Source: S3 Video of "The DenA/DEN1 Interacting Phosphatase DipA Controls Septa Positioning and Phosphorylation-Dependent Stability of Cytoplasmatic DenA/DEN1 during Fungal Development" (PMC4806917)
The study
The authors work with the mold Aspergillus nidulans and ask how the stability of DenA, an enzyme that removes the ubiquitin-like protein Nedd8 from other proteins, is controlled during growth and development, and what its binding partner DipA does.

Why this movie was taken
It is part of the live imaging of DenA and DipA by bimolecular fluorescence complementation (BiFC). DenA carries one half of YFP and DipA the other half, so fluorescence (apparently shown in green) appears where the two proteins come together. Mitochondria are stained with MitoTracker Red (red). The strain appears to be a denA deletion carrying both fusions; hyphae were grown in liquid minimal medium. Single panel, widefield fluorescence, 63x objective. Average interval about 3.1 s; the caption gives 35 frames (the file has 36), so a little under 2 min. No clock is printed. Scale bar 5 µm.

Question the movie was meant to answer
Where is the DenA-DipA signal in the hypha over time, does its position change, and how does it relate to the mitochondria?

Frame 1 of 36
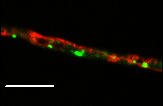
A hypha of *Aspergillus nidulans* is a tube of shared cytoplasm in which motors and cytoplasmic flow distribute nuclei, mitochondria and vesicles. DenA strips Nedd8 from proteins. Nedd8 on cullins activates ubiquitin ligases, so the amount of DenA matters for growth and development, and a phosphatase partner such as DipA could alter DenA's stability by changing its phosphorylation. The split YFP reports where the two proteins have met. Because reassembled YFP is generally very stable, a spot can also carry complexes formed earlier and elsewhere, and a moving spot shows transport better than it shows new binding.

At the start, the DenA-DipA complexes are concentrated in a few discrete bodies over a faint cytoplasmic haze. Most are round and about half a micrometre or less across, while one irregular body over a micrometre long, with a small lobe, is probably several clustered together. The mitochondria are well stained, so they probably hold a membrane potential, and they form a cortical strand that opens into loops around unstained spaces, perhaps nuclei or vacuoles. The large body lies beside this strand, whereas some spots toward the other end sit among mitochondria and partly overlap them. In a tube under two micrometres wide, such overlap could be chance, so shared movement will be the better test.

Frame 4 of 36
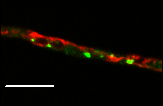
The DenA-DipA bodies are being carried along the hypha independently of one another, which points to motors on the cytoskeleton rather than bulk cytoplasmic flow. Over about 9 s, one small body travels about 2 µm to the edge of the looped mitochondria, while the bright body near the other end moves about 1.5 µm the opposite way. Between them, another body beside the loop barely shifts, so flow or stage drift cannot explain all three. Net speeds near 0.2 µm/s are slow for endosome runs in other hyphae, so slow or interrupted transport is likely.

The oncoming bright body reaches a nearly stationary small one and they become one lobed spot; contact and fusion cannot be distinguished at this resolution. The large irregular body first shifts slightly backward, then advances about a micrometre and becomes compact, by rearranging or turning. The main mitochondrial strand and loops largely stay put, so these bodies move past mitochondria rather than riding on them.

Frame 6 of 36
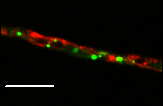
The lobed body comes apart: the bright body carries on about 1.1 µm in its original direction, leaving the small one where it had been. Their meeting is therefore better explained as brief contact or passing than lasting fusion, although fusion followed by fission is not excluded.

A small DenA-DipA carrier turns round. The body that had just reached the edge of the mitochondrial loop backs out the way it came, about 1.5 µm in 6 s (0.25 µm/s), while its neighbour on the loop stays put, perhaps tethered or without an active motor. One cargo going both ways points to opposing motors, probably on microtubules, rather than flow. The large body, now round, meanwhile advances about 0.7 µm toward the oncoming bright one.

A second small spot appears on the far side of the loop, probably coming into focus rather than assembling in 3 s. The spot overlapping the mitochondrial clump leaves it just as a similar streak appears about 0.9 µm farther along the strand, so it probably moved there, and the bright body now abuts the clump's other side. These mitochondrial contacts look transient.

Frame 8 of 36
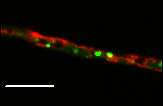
The small DenA-DipA carrier turns round a second time. Having backed away from the mitochondrial loop, it covers about 0.8 µm and then 1.1 µm to re-enter it, dimming as it probably leaves focus. If it is the same body throughout, two reversals about 6 s apart fit switching between opposing motors, as dynein and kinesin cargoes do in other hyphae. Its neighbour on the loop stays put, again arguing against flow.

The two largest bodies continue toward each other by about 0.5 and 1.1 µm, closing their separation from roughly 2.6 to 1.2 µm. The faster one slides across the mitochondrial clump: its overlap is first on its leading side, then on its trailing, lower side. The clump stays behind but flattens and spreads, perhaps pushed aside or remodelling independently. This supports passing contact rather than riding on mitochondria.

The small spot ahead of the other large body vanishes, whether by merging, hiding behind it or leaving focus, while another carrier appears at the far end of the visible segment.

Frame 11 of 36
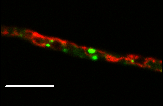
The two large DenA-DipA bodies pass each other without fusing. The oncoming one leaves the mitochondrial clump and keeps a steady course along the cortical mitochondrial strand, about 1.9 µm in 9 s (0.2 µm/s). The other first backs up by about 0.4 µm toward the opposite side of the hypha, then stays there while its partner slides by. They touch for a moment but are separate again 3 s later, so close contact alone does not merge these bodies. They probably run on different tracks; the sidestep could be a motor switch or simple displacement in a narrow tube.

The clump stays behind, again arguing against riding on it. The passing body does overlap the strand, so it may follow a microtubule shared with mitochondria. A thin mitochondrial branch near the parked body shifts from crosswise to oblique, perhaps pushed or tethered.

Elsewhere, one spot on the loop and another among the mitochondria farther along stay put, so some bodies may be anchored. The carrier at the far end brightens briefly, then disappears, probably leaving the field or focus.

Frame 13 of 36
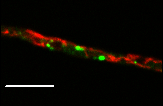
After passing, both large DenA-DipA bodies continue in their original directions, so the encounter delayed one without reversing it for long. The body on the mitochondrial strand runs another 1.4 µm at about 0.2 µm/s. The other barely moves for 3 s, then advances about 0.6 µm toward the mitochondrial clump. This supports a brief stall in the narrow tube, perhaps from crowding, before its motors resumed.

The leading body now trails a small lobe, which could be a second carrier picked up or unmasked, or the body stretching under motor pull. A faint spot seen ahead of the other body is next seen behind it, possibly a small carrier slipping past.

The strand body crosses the base of the thin mitochondrial branch, which straightens but stays behind: the body may share a track with the mitochondria but does not carry this branch along. The spot on the loop remains nearly fixed, while the one among the distant mitochondria shifts only about 0.3 µm, suggesting loose tethering.

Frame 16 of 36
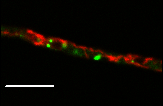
The large DenA-DipA body switches direction: it advances another 0.3 µm to the mitochondrial clump, is recorded once as a streak about 1.2 µm long, then lies compact about 0.7 µm back the way it came. The streak spans just the gap between its positions before and after, so the body probably made most of this step during the exposure. If that lasted about 1 s, as the captions of the companion movies state, it moved at roughly 0.5-0.7 µm/s, so carriers can burst well above their net speeds. Stretching between opposing motors, or rearrangement of clustered bodies, is not excluded. The clump stays behind, so this contact was again transient.

The body on the mitochondrial strand takes its fastest step so far, about 1.1 µm in 3 s, then slows near the end of the loop and dims to a weaker patch that stays there. It has probably stalled and left focus, since reassembled YFP should not disappear this fast; a faint signal already there means a second body is possible.

Meanwhile a small carrier apparently leaves the loop along the opposite side, covering about 2.5 µm at 0.27 µm/s while fading. Two loop spots stay put, one now brighter, so parked and mobile bodies still coexist.

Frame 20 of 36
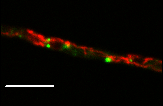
The remaining large DenA-DipA body resumes its approach to the mitochondrial clump. It pauses for about 3 s while rounding up, then advances roughly 0.5, 0.3 and 0.3 µm, so its latest reversal was brief. The net speed, near 0.09 µm/s, is well below its former partner's last run. Pauses and short back-and-forth steps are typical of opposing motors, although drag in a crowded tube could also slow a body this large.

Its leading edge now overlaps the clump, renewing a contact that had been lost. Meanwhile the compact clump opens into thinner loops as the body comes alongside; pushing, or independent mitochondrial remodelling, could explain this. The thin mitochondrial branch also shortens and turns upright with no bright body touching it, which weakens the earlier idea that passing bodies move it.

The lower loop spot stays fixed, while the upper one and the distant spot shift only about 0.2 µm, consistent with tethering. The diffuse spot at the loop's other end wavers by about half a micrometre without a sustained run.

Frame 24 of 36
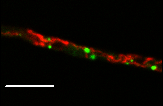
Both large DenA-DipA bodies now move back toward each other, so these carriers reverse repeatedly, as expected if opposing motors share one cargo. The body at the mitochondrial clump retreats about 1.5 µm in 12 s (0.13 µm/s), leaving the clump behind and again showing only passing contact. It dims strongly on the way and then partly recovers, which fits movement through focus better than loss and rebuilding of complexes.

The diffuse spot at the loop's end barely moves for 6 s, then sharpens and runs about 0.7 and 1.1 µm along the mitochondrial strand, back the way the strand body had come. This supports its being that body, which had stalled out of focus and has now turned round. It now covers the base of the thin mitochondrial branch, about 0.9 µm from the other body.

A third bright body appears near the far end; haze at the field edge 3 s earlier suggests that it moved in rather than assembled. A second small spot shows up beside the parked one among the distant mitochondria. The loop spots and that parked spot stay where they were, again arguing against bulk flow.

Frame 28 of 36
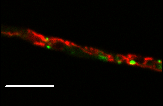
The strand body makes the fastest sustained DenA-DipA run so far, about 4.8 µm in 12 s (0.4 µm/s), with steps of up to 1.5 µm per frame. Its earlier run the other way was longer, about 8 µm in 40 s without a reversal, but only half as fast. Pauses longer than a frame therefore cannot explain the slower speed; different motors for the two directions, varying drag, or pauses shorter than 3 s could. It passes its former partner again without lasting fusion, crosses the mitochondrial clump, which stays put, and stops on top of the small spot long parked among the mitochondria beyond, where the two had met at the start. A tether or shared docking site there is possible, but chance overlap is not excluded.

A small spot beyond the clump apparently moves to meet the runner, separates from it and then turns back. The partner lags, blurs and then shifts about 0.7 µm toward the clump; defocus is likelier than breakdown of complexes. The third body shifts slightly outward, then gives way to edge haze, leaving the field or focus, and a small carrier appears near that edge.

The loop spots remain nearly fixed, while the thin mitochondrial branch folds into the strand. This follows the body's passage, but may be coincidence.

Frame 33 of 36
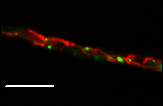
The DenA-DipA body that made the long run now stalls and reverses, a further sign that opposing motors share one cargo. It holds still for about 3 s, backs up in short steps with another pause, then covers about 1 µm in the last 6 s (0.16 µm/s). It slides off the mitochondria it had been overlapping into a gap between them, and they stay behind. A small spot is left among them, most likely the parked one it had covered, with similar brightness and nearly the same place as before. The two therefore overlapped for about 12 s without lasting fusion. The small spot that had approached is lost against the runner; a dim lobe on the runner's far side may be this spot, having passed it.

The former partner fades to a diffuse patch. Small spots appear on the clump and then on the strand, where one shifts about 0.7 µm; they could have come into focus or split from the partner. The lower loop spot nearly vanishes and then returns in the same place, and the body at the field edge also reappears, supporting defocus over loss of complexes. The small carrier near that edge moves inward about 1 µm, then partly back.

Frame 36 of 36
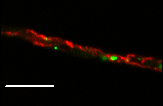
A long-parked DenA-DipA body starts to move. The lower loop spot creeps about 0.65 µm in 9 s (0.07 µm/s) away from the neighbouring mitochondrial end, while the upper loop spot stays fixed. Its earlier stillness was therefore a pause or reversible tether, not permanent anchoring. A nearby mitochondrial clump shifts about 0.4 µm the same way, so local drag could contribute, but the parked spot among the distant mitochondria drifts about 0.3 µm the opposite way, against one flow along the hypha.

The large former runner continues back about 0.75 µm over 6 s, then stops and elongates. A diffuse body, probably its former partner, lies just ahead, still separate. The small carrier near the field edge again turns inward, covering about 1.5 µm past mitochondria that stay behind. The strand spot fades, probably through defocus.

Over the movie, DenA-DipA complexes travel both ways, pause and reverse, mostly passing mitochondria rather than riding them. This favours motor-driven transport, but the carriers' identity, their tracks and any effect on DenA stability remain untested here.

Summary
In this hypha, DenA-DipA complexes are concentrated in a few discrete bodies that are carried along a shared cytoplasm containing a mostly stable mitochondrial strand, loops and clumps. From the start, neighbouring bodies move in opposite directions or stay parked, and a small carrier reverses twice within about 15 s, which argues for motors on cytoskeletal tracks over bulk flow. One large body runs about 8 µm in 40 s (0.2 µm/s) without reversing, too persistent for diffusion, and passes a second at about 31 s without lasting fusion. The second shuttles over 1-2 µm, reversing near 45 s. The runner then stalls and dims, probably out of focus, and from about 65 s apparently comes back, running about 4.8 µm in 12 s (0.4 µm/s) past its partner. It halts on a small parked spot from about 84 s and backs off again. Net speeds are mostly 0.1-0.4 µm/s, below the 1.7 µm/s of long peroxisome runs in A. nidulans (PMC9882315), although 3 s sampling could hide faster bursts; one streaked image suggests a burst of 0.5-0.7 µm/s. Some spots stay parked for most of the movie, and one creeps away in the last 9 s. Spots often fade and return, so focus explains much of the intensity change. The cytoplasmic haze falls by about a third while the mitochondrial stain loses only about a tenth; the haze also falls in both companion movies, so this is probably bleaching rather than loss of complexes.

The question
The movie answers this partly. It clearly shows DenA-DipA signal in discrete cytoplasmic bodies plus a faint haze, and clearly shows that positions change: compare frames 1, 8, 16, 24 and 36, with the reversals in frames 4-8, the passing in frames 8-13 and the fast run in frames 24-28. The relation to mitochondria is less clear. Bodies lie beside, cross or briefly overlap them, but usually leave them behind (frames 8-11, 24-28, 28-33), so most do not ride on mitochondria. They may share tracks with the strand. Chance overlap in so narrow a tube, and the widefield blur, prevent firm claims about contact. Because split YFP can persist, the movie cannot show where complexes form.

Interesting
1. Large bodies touch and pass without lasting fusion (frames 8-13, 24-28), and the runner covers and then uncovers a parked spot (frames 28-32). They may be membrane-bound organelles that lack fusion competence, or condensates on separate tracks. Separation is fairly certain, the nature of the bodies unknown. Test: co-label endosomes, peroxisomes and vacuoles, and use correlative electron microscopy.

2. One body runs twice as fast one way as the other (frames 1-14, 24-28), while others stay parked, and one parked spot finally moves (frames 33-36). Different motors for the two directions and reversible tethers could explain this. I am fairly confident of the speeds and switching, less so of the cause, since identities were sometimes inferred across fading. The loop spots flank an unstained space that could be a nucleus; in the companion movie with labelled nuclei, a small spot likewise stays beside a nucleus. Test: label nuclei and mitochondria together, and use faster volumetric imaging with tagged microtubules, in dynein and kinesin mutants and after microtubule or actin depolymerization.

3. A thin mitochondrial branch bends and folds near passing bodies (frames 11-13, 24-28), perhaps through pushing or tethering. Confidence is low, as it also changed without a bright body touching it (frames 16-20). Test: compare branch movements with and without passages across many hyphae.

